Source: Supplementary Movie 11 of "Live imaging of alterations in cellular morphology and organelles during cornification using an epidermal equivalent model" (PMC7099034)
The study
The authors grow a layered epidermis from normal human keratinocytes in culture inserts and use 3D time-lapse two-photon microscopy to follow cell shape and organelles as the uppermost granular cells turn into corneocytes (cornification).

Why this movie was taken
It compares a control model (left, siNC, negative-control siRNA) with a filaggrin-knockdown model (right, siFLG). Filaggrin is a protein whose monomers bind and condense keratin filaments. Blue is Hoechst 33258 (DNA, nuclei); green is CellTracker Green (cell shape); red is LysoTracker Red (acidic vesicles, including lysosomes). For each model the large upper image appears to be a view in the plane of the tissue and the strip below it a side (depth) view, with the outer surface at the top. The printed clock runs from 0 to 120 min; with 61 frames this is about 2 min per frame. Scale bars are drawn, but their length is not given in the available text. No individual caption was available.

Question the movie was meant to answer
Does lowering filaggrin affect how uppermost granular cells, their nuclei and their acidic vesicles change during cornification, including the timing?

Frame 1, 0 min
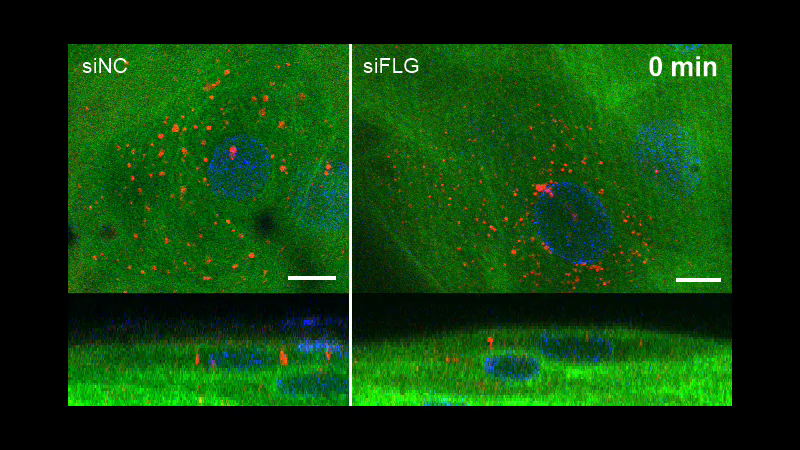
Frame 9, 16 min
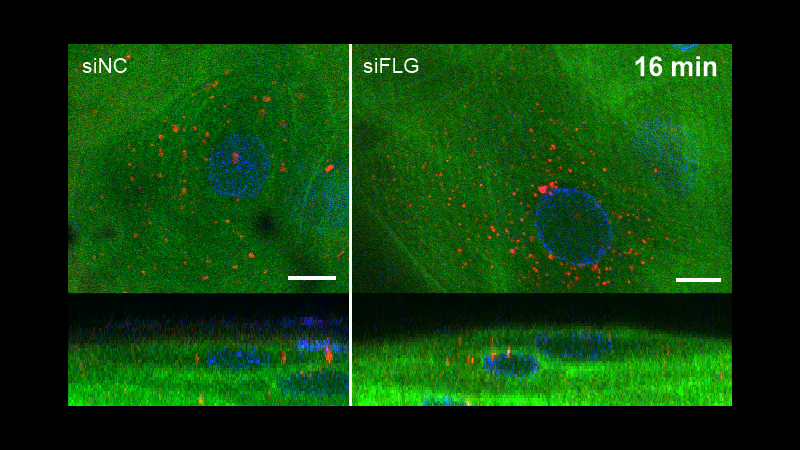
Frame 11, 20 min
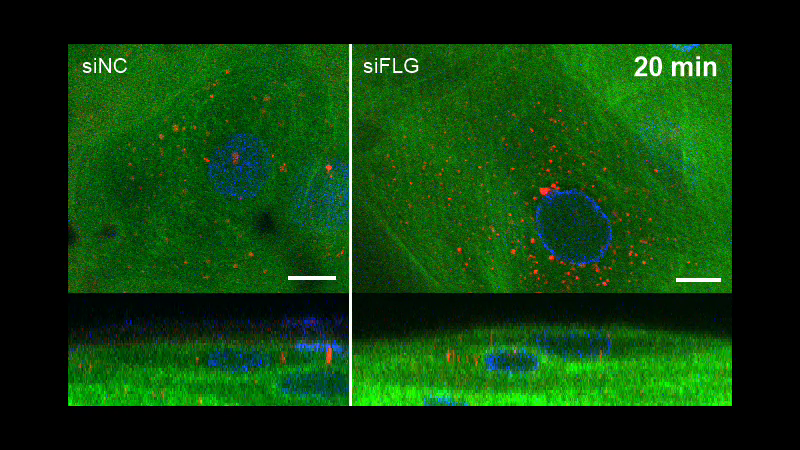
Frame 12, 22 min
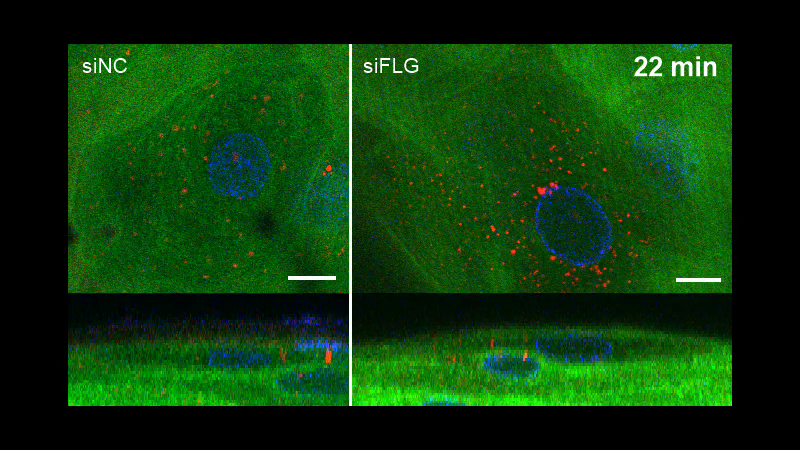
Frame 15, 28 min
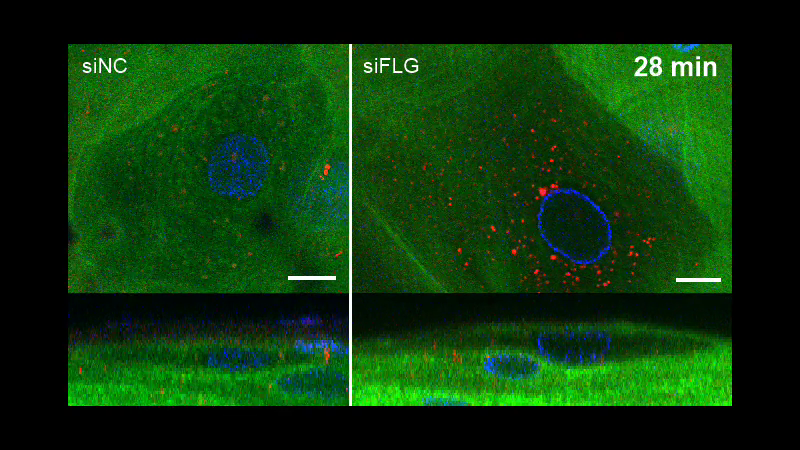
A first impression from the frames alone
The two focal cells sit in different surroundings: the control lies under a dim, LysoTracker- and Hoechst-speckled zone, the siFLG cell almost at a free surface. Frames: from the first frame, the control depth view has a hazy band with little CellTracker but scattered LysoTracker and Hoechst signal above the focal nucleus. It includes a faint nucleus-like remnant near the neighbouring cell. The siFLG view shows only a thin CellTracker cap over the dome and then dark space. Inference: the control cell is probably covered by earlier corneocytes and the siFLG cell has few or none. The notes compare timing without this difference. Overlying stiff layers, hydration and distance from air could each change swelling and collapse speed without any direct effect of keratin bundling. Fewer retained corneocytes could also be a consequence of knockdown, or different display settings could hide them.

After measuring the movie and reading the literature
Two compared skin cells had unequal cover
In this one pair of cells the control lies under about twice as much labelled covering material as the filaggrin-depleted cell, but the only other filaggrin-depleted field shown has a cover as deep as its control, and whether cover affects flattening speed is untested.

What is missing comes first. Nothing here tests whether the material above a cornifying cell changes its speed of collapse. That needs cover and timing in many control and knockdown cells from raw stacks. Movie 11 has one cell per arm.

In that pair, the observation holds. Above the control cell, in 7 of 7 blocks across the panel, LysoTracker and Hoechst signal begins about 4 um above the CellTracker edge. A nuclear remnant lies over the flattened neighbour. Above the knockdown cell all labels fall together within about 2 um, in 10 of 10 blocks at the start and end. After flattening, labelled material extends 4.4-5.2 um above the control nucleus and 1.8-2.7 um above the knockdown nucleus, blur included. The knockdown panel is displayed brighter, so low gain does not hide a band like the control's.

Several measurements pull the other way. The control band is greener at first and becomes distinct only later. Knockdown cover read 4.4 and 6.2 um in frames 1 and 5, where the faint nucleus defeats the edge measure. In another control, Movie 2, the cover itself carries CellTracker, so the knockdown cell's green cap may be a corneocyte. "Almost at a free surface" is therefore not established.

The difference does not extend to the other knockdown field. Movie 9 has a CellTracker-poor zone with flattened nuclei like control Movie 10. Cutting through the two renders gives a median depth of 11.6 um in knockdown and 10.0 um in control, 177 tiles each; tiles under 5 um number 1 and 4. These depths assume linear clipping and depend on display. They argue against general loss of cover, but also fail to show near-bare patches that would make Movie 11 an ordinary local variation. Differences between cultures or in labelling remain open.

The paper's delay rests on 28 control and 22 knockdown cells, not this pair. Its supplement prints the same depth views without discussing cover; no passage read reports matching for it. The nearest opened paper finds a modestly thinner stratum corneum after filaggrin siRNA, ratio 0.83; a review finds mixed results.

Conclusion: a real, poorly matched example pair, useful as a caution about reading this movie as a controlled comparison. A mechanical effect of cover is speculation.

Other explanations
(1) General SC thinning by knockdown: published SC ratio 0.83 and fewer layers, but the review finds results from thinning to normal; Movie 9 went against it and H&E bands look similar by eye. About 15% as a contributor. (2) siFLG cover present but unlabelled, or CellTracker-positive and so merged with the cell: gain and black level argue against hidden labelled cover, but dim or unstained corneocytes remain possible, and Movie 2 shows a control cover that is CTG-positive, so the siFLG green cap could itself be a corneocyte. About 20%. (3) siNC band is blur or bleed-through: against, inverted colour ratio and a separate nucleus; under 5%. (4) Cover causes the slow collapse: see novel case; the required per-cell test could not be run. Fig. 5 and Supplementary Fig. 6 show the delay over 28 siNC and 22 siFLG cells, with no cover data.

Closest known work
Nearest opened: PMC6790913 (passages read): FLG siRNA in full-thickness organoids gives SC thickness ratio 0.83+-0.05 (n=8) and fewer layers on TEM. Same perturbation; fixed tissue, no live cornification. PMC6562513 (opened, passages): review; FLG-knockdown cultures range from thinned to normal SC. PMC7099034 (source, opened): same images, no cover analysis. PMC9102150 (opened with search terms, no passage matched; abstract only). PMC4669814 (abstract in search only): FLG2 knockdown, compact SC. Left as new: only the note that this example pair is unmatched for cover. No paper in 6 searches linked cover to flattening time.

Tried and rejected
Gain/black-level explanation. First tile map of Movies 9/10: 13 siFLG and 15 siNC tiles read 0; most lie along the lower-right cut face and one siNC tile on the left edge; replaced by the inner-face map with 177 tiles each, which still has 2 siNC tiles at 0 and 1 siFLG tile near 0.4 um. My earlier label of artefact was wrong for a confirmed pixel difference and is withdrawn; so is the claim that variation within a field is shown.

